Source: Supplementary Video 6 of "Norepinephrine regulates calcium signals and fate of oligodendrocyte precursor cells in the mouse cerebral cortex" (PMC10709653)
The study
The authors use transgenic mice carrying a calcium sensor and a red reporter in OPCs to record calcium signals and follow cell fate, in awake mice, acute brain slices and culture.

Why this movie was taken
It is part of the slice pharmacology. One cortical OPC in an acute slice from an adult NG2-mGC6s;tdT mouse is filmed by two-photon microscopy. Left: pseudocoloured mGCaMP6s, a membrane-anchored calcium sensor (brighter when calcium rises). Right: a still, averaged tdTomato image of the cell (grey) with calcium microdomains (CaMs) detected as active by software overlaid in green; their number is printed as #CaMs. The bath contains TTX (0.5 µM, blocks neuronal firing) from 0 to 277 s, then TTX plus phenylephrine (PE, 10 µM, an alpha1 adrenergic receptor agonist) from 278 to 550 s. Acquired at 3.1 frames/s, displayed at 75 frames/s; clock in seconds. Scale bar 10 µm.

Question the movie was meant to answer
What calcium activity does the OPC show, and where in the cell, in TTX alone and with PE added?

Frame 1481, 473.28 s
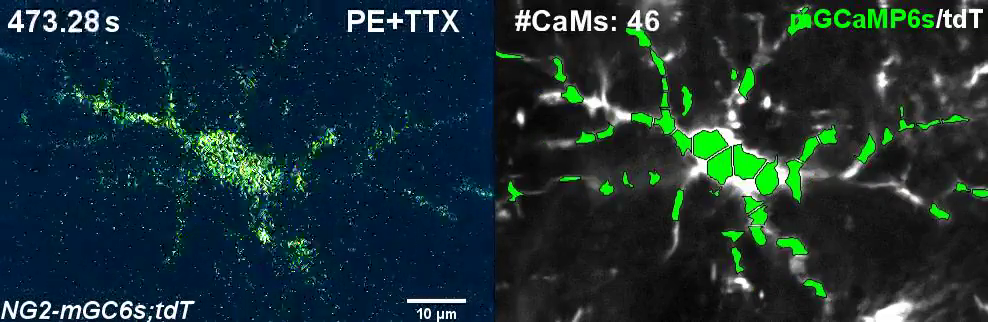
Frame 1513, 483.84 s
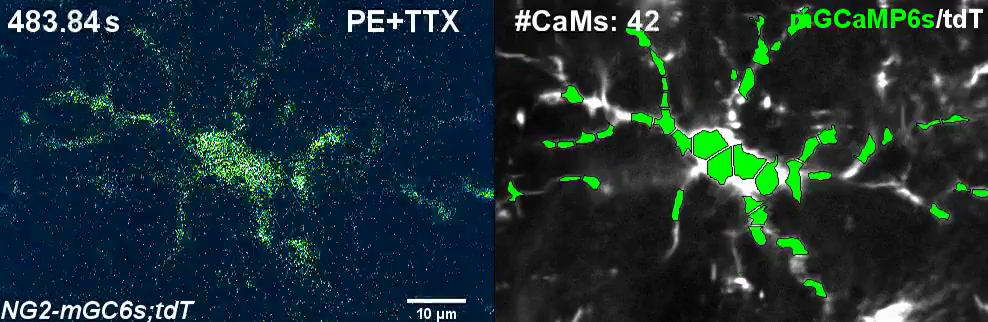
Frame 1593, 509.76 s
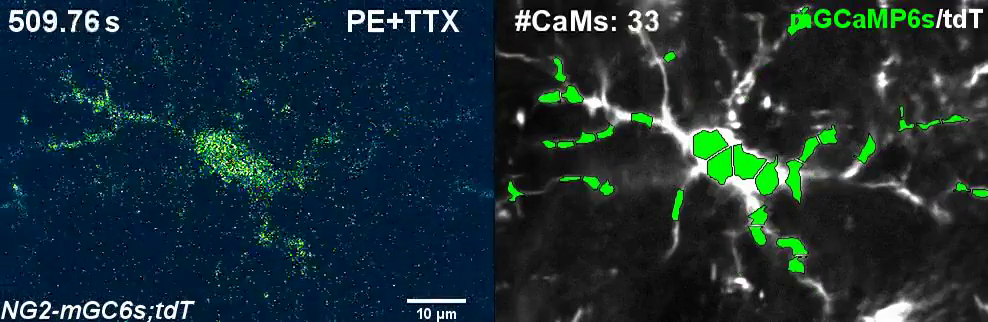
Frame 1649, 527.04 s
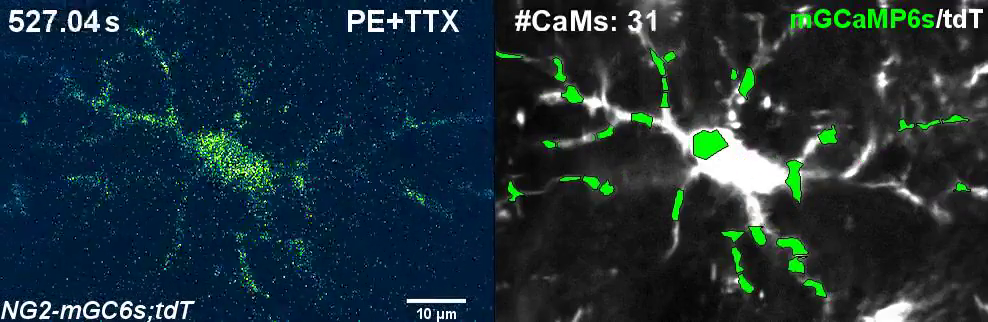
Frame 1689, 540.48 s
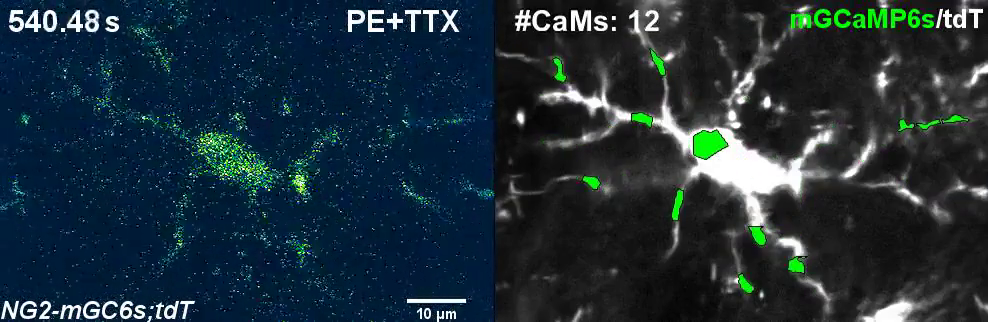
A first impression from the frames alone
The soma makes one long event while branches refire; later bursts at the same stub do not reignite it. Seen: somatic mGCaMP6s stays near peak until about 420 s, declines and is near its TTX level from about 510 s, with PE still present. The stub and inner curved branch are bright again at 477-485 s and 540-549 s without a somatic rise. Inference: somatic stores or IP3 receptors may be refractory or partly depleted while thin branches recover quickly, or somatic ignition needs several coincident inputs. Either would make the soma report the onset of strong noradrenergic drive while branches report its continuation.

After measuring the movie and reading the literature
Cell body fires once while branches fire repeatedly
In one oligodendrocyte precursor cell kept in an adrenergic drug, the cell body gave one calcium rise lasting about two and a half minutes. Its branches, including a stub beside the cell body, flared again later without a new rise in the cell body; the paper's own figure for this cell plots most of this.

What cannot be tested comes first. Saying why the soma fails to fire again needs longer phenylephrine recordings, repeat pulses and a store sensor. This film is one cell with one somatic event and two later stub bursts, so only the pattern is seen; the cause is untested.

The cell is an oligodendrocyte precursor in a slice, with neuronal firing blocked and phenylephrine then added. Branches responded first, from about 291 s, while the soma stayed at rest for another minute. At 351 s the soma rose abruptly, about 3 s after the adjoining stub. It peaked near 385 s, was at half height at 465 s, a tenth at 504 s, and at its TTX mean by 538 s.

Branches fired again. Near 480 s the inner curved branch climbed from 14% to 81% of its first amplitude, the left main branch from 9% to 89%, and the stub from 39% to 77%. Near 541 s the stub went from 4% to 60%. The soma did not follow: its deviation from trend was -1 and then -7, against a null spread of 1.6, and a step test that returned +58 at the true rise found none. Movement, repeated frames and background do not account for this.

Limits: at the first later burst the soma was still 40-45% active, so only one of two tests re-ignition from near rest, and the film ends during that one. The printed CaM count misleads late on.

A refractory soma is possible but not required. Before firing, the soma ignored 39-44% of the arbor being active; it fired as this passed 57-73%. In the last burst only 36-37% was active, so too little coincidence suffices. Against this, the 472-480 s burst reached 70-72% at that cut-off, and 35-38% at a stricter one, without a somatic rise. The cell had also been briefly exposed to phenylephrine beforehand.

No movie of three repeats the pattern. Cultured somata fire repeatedly under CNO and phenylephrine. A second slice cell in Fig. 5n shows one central plateau.

The paper already plots the core. Fig. 5a-c is this cell rotated by 90 degrees; its somatic traces show one plateau while branch traces refire. The passages read do not comment on it. In astrocytes, fading distal events, dependence on recent activity and a spatial threshold are published. What remains is a one-cell remark: two stub bursts without a somatic rise.

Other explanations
1. Somatic store depletion or IP3-receptor refractoriness. FOR: no somatic rise at 472-480 s although the active arbor fraction matched ignition at one cut-off; astrocyte precedent in PMC11089000. AGAINST: not needed for the 540 s burst; somata refire in culture under CNO (SV8; Supp Fig 9c-d) and PE (Supp Fig 7m), a different preparation. About 40% as a contributor. Untested.
2. Falling effective PE drive or alpha1-receptor desensitisation across the whole cell. FOR: active arbor falls from above 80% to 17-37% late. AGAINST: branches still reach 55-80% of first amplitude, so it is not complete. About 35% as a contributor. Untested.
3. Geometry: a small branch burst is diluted in the large soma or stops at the narrow neck. FOR: the gap ROI stays flat. AGAINST: the same stub led the soma by 3 s at first ignition, although other branches were active then. About 35% as a contributor.
4. The stub belongs to a process that only crosses near the soma. FOR: a dimmer gap lies between them. AGAINST: the gap fills in the PE plateau (107 against 49) and the tdT still shows continuity (prompt). About 10%.
5. Imaging artefact. AGAINST: drift at most 0.4 px, background nearly flat, no repeated frames, and the somatic plateau is plotted in Fig. 5c. Under 3%.
6. Prior PE exposure. Cells were briefly exposed to 10 uM PE before each experiment to find them, so 'one event' describes this recording only. Cannot be excluded as a modifier.

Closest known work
Nearest: PMC10709653 (source, opened in passages): same cell and traces plotted. Left as new: only the remark that 2 later bursts of the stub beside the soma had no somatic rise.
PMC11089000 (opened at passages): hippocampal astrocytes in vivo. Distal events propagate to the soma or fade before it; propagation is lower after recent activity, attributed to partly depleted stores, and is facilitated by noradrenaline. Same: conditional somatic invasion with dependence on recent activity. Differs: astrocytes, seconds-long events, population analysis.
PMC11649242 (opened at passages): cortical astrocytes. The soma is recruited when about 23% of arbor domains are active; surge needs IP3R2. Same: spatial threshold. Differs: astrocytes, sensory stimulation; 23% is not comparable with my pixel fractions.
PMC10278990 (abstract opening only): astrocyte signals start distally and reach the soma, which then oscillates.
PMC5052029 (abstract opening only): NG2 cells show dendritic and global calcium signals from synaptic input and voltage-gated channels.
I did not find an OPC paper describing somatic refractoriness under agonist; the search covers open papers' titles and abstracts only.

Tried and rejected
Small hidden somatic rise at the later bursts: none found by the trend-residual and step tests, with the 351 s rise as positive control. Left and right halves of the soma tested separately: no clear rise in either. Drift, repeated frames and background change: rejected. #CaMs as a measure: rejected as misleading late in the movie. My first guess that Fig. 5c trace 5 was the stub: rejected, since it is a branch beyond it. A general one-event rule for OPC somata: rejected in culture. An arbor threshold value: not claimed, because it depends on the cut-off. First run of a check stopped on an error part-way; redone in a check.

